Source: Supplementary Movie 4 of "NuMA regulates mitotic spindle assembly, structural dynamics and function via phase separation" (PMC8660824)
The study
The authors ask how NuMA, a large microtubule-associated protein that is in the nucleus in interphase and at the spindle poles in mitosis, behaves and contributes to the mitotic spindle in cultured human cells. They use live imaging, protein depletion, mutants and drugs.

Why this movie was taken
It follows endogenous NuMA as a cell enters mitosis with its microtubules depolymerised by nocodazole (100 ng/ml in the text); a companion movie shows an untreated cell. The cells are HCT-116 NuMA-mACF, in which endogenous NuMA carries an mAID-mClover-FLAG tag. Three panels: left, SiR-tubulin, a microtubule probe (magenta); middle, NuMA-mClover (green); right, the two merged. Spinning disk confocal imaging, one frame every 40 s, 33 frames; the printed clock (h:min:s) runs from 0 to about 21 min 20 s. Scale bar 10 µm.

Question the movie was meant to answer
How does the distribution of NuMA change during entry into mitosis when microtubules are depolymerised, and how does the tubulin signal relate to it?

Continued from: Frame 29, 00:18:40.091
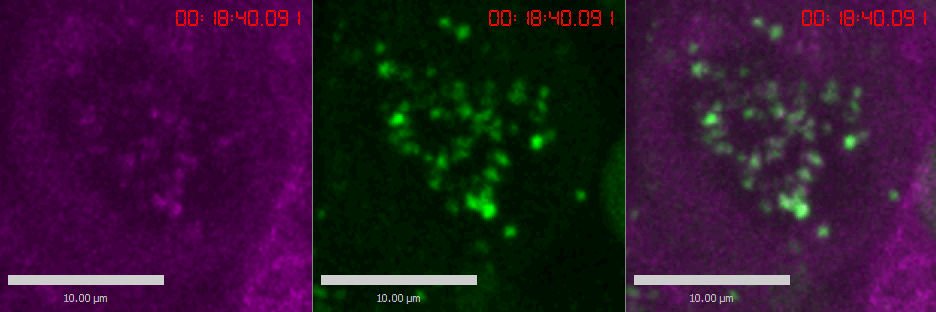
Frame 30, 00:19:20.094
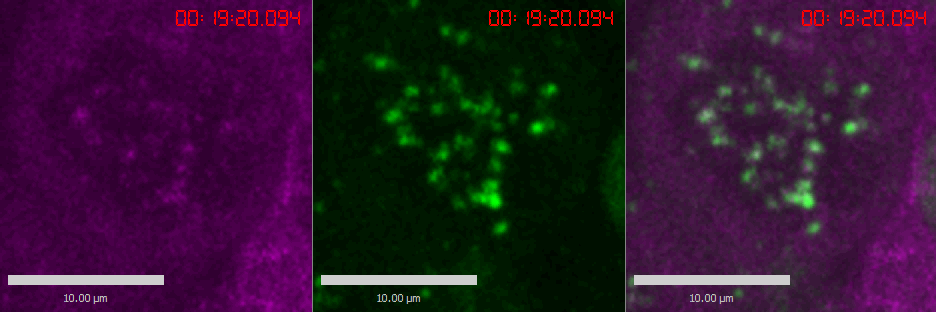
NuMA stays in dozens of separate foci with no pole forming, and most of the main field moves as a connected set. The rod-like foci, the lower chain and the flank cluster shift together by about 0.6–0.9 µm, while foci on the side away from the neighbour move only 0.3–0.5 µm, and an outlying pair above moves slightly the opposite way. A turning scaffold, probably chromosomes, fits this better than drift alone.

The apparently free body beyond the lower chain has nearly stalled: it slides about 0.6 µm sideways and remains just under 2 µm away, so its earlier approach looks like wandering more than capture. The outlier nearer the neighbour is lost from view.

Tubulin at the lower chain fades to about half, though it stays detectable, while NuMA there remains very bright and branched. At the upper-left cluster tubulin brightens as NuMA dims. Since the two channels change differently over one frame, small microtubule remnants may be remodelling, or the section may be passing through different parts of each cluster, which the sharper border tubulin would suit.

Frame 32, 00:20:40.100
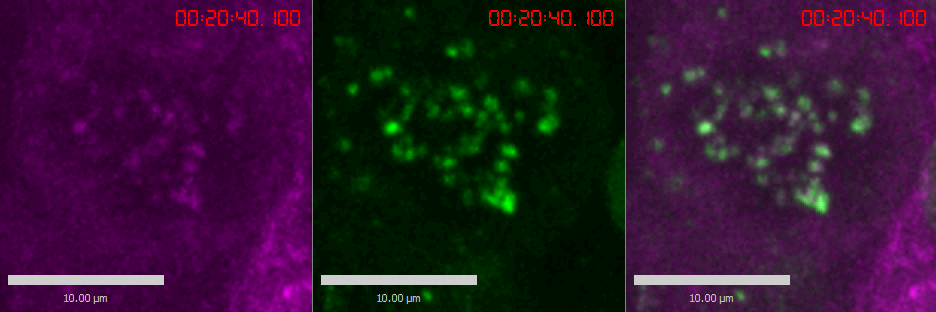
NuMA stays in dozens of separate foci with no pole forming, and tubulin now marks nearly all of them. At 20:00, faint NuMA strands join foci into a branched string in the upper middle, with SiR-tubulin specks along it. By 20:40 it reads as separate beads again, but tubulin persists there, in the column above the lower chain and as a compact spot on the upper-left cluster. Tubulin also recovers at the lower chain and the upper-left NuMA brightens, so the opposite changes of the previous interval were brief. Microtubule remnants or concentrated free tubulin still both fit.

The lower chain opens into a rod and a round bead, then looks joined but still branched, which suits a tilting cluster better than lasting fusion. In the last 40 s the upper-left cluster moves about 1 µm toward the lower side, about three times as far as the flank foci near the neighbour, so the mass probably turns or deforms. The body beyond the lower chain disappears from 20:00 without visibly joining it, probably by leaving the focal plane.

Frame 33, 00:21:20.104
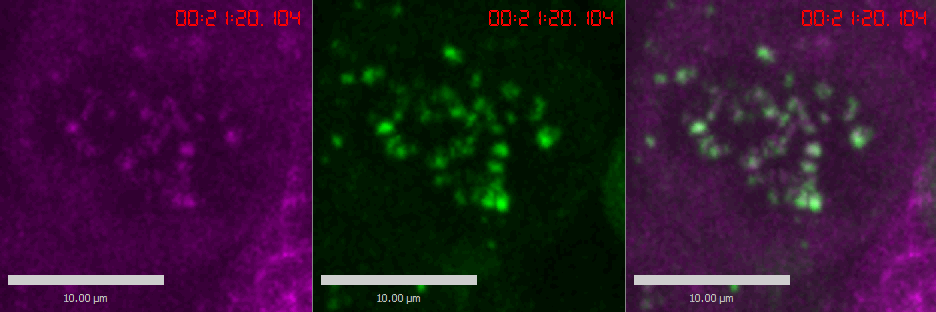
NuMA ends the movie in dozens of separate foci with no pole formed, and tubulin among them now looks partly filamentous. SiR-tubulin shows thin streaks about 1–1.3 µm long, including a forked one in the upper middle and a short one above the upper-left cluster, with only faint NuMA along parts of them. Such shapes favour short microtubules or bundles that survived the drug or regrew, over free tubulin merely concentrated by NuMA, though chains of unresolved dots remain possible. Compact tubulin spots also sharpen at the upper-left and flank clusters, the lower chain and the column above it. Most NuMA foci, more than four in five, now carry tubulin, and the brightest NuMA foci tend to carry the most. Sharper border tubulin means focus may contribute.

The lower chain goes from rod and bead to two touching beads with a stalk, again without rounding up. The flank cluster moves about 0.9 µm toward the lower side, while the column shifts about 0.5 µm away from the neighbour, fitting a turning or deforming mass. Over this movie, then, NuMA clusters at many sites despite nocodazole, and tubulin joins most of them later; whether undetected remnants seed the clusters remains open.

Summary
NuMA starts behind an intact nuclear envelope, apart from cytoplasmic tubulin (0:00–2:40). Between 2:40 and 3:20 tubulin enters the nuclear region in one step, so the envelope has probably opened, and the first NuMA foci appear in the same frame. By 5:20 dozens occupy the former nuclear region while diffuse NuMA fades without a visible rise in the cytoplasm, so they probably recruit existing protein. The neighbour's nucleus stays smooth, so mitotic entry, not the drug alone, probably triggers the change.

In the untreated companion cell, NuMA also forms a few bodies, but they carry tubulin, move to two tubulin-rich poles and mostly join them within about 8 min. Here NuMA stays in scattered foci to 21:20 and no pole forms. Tubulin joins gradually: about 15% of foci have it at 5:20, a third at 8:40, 60% at 10:40 and more than 80% at 21:20, when thin streaks also appear. Foci partly move together and chains persist without quick rounding, which suits a shared scaffold or slowly relaxing condensates. Changes of focal depth make individual mergers and losses uncertain.

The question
On entry into mitosis with microtubules depolymerised, NuMA changes from a diffuse nuclear pool (0:00) to many discrete foci (5:20, 8:40) that never converge on a pole (21:20). The movie shows this clearly, though for one cell and one optical section. Compared with the untreated cell, it suggests that microtubules are needed to gather NuMA bodies at poles but not visibly to form them. The tubulin relation is a change over time: early foci match tubulin little more often than chance (5:20), most later ones match it (16:40, 21:20), and some specks move with NuMA (16:00). Early NuMA foci of similar brightness lack tubulin, so bleed-through is unlikely. Remnants below detection could still seed the foci, and the movie cannot show whether NuMA recruits tubulin, holds microtubule remnants or shares another site with them, such as kinetochores.

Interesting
First, detectable tubulin follows NuMA clustering by several minutes, and ends as short streaks. Purified NuMA caps and stabilises microtubule minus ends (PMC11812572), so the foci might protect short microtubules; SiR-tubulin, a taxane-based probe, might also stabilise them. Confidence in the order is good, in the cause low. Tests: higher nocodazole, tagged tubulin without the probe, and acute NuMA degradation through the mAID tag.

Second, NuMA clusters here form branched chains that last for minutes, yet in companion nocodazole movies NuMA bodies fuse, split and largely vanish within about 40 s of 10% 1,6-hexanediol. Together these suggest weakly held, probably viscous condensates more than a solid, perhaps tethered to chromosomes or short microtubules. CDK phosphorylation is reported to release NuMA from chromosomes at mitotic entry (PMC8047419), which makes direct DNA binding less likely. Confidence is moderate on the material, low on the tether. Tests: DNA and kinetochore markers, fast z-stacks and photobleaching recovery.

Third, a tubulin-poor zone surrounds the foci even after the envelope probably opens (16:40, 21:20), at about 0.8 of the tubulin signal outside. Chromosomes or surrounding membranes may exclude free tubulin. I am fairly confident in the zone, not its cause. Tests: membrane and DNA markers, and an inert fluorescent dextran.

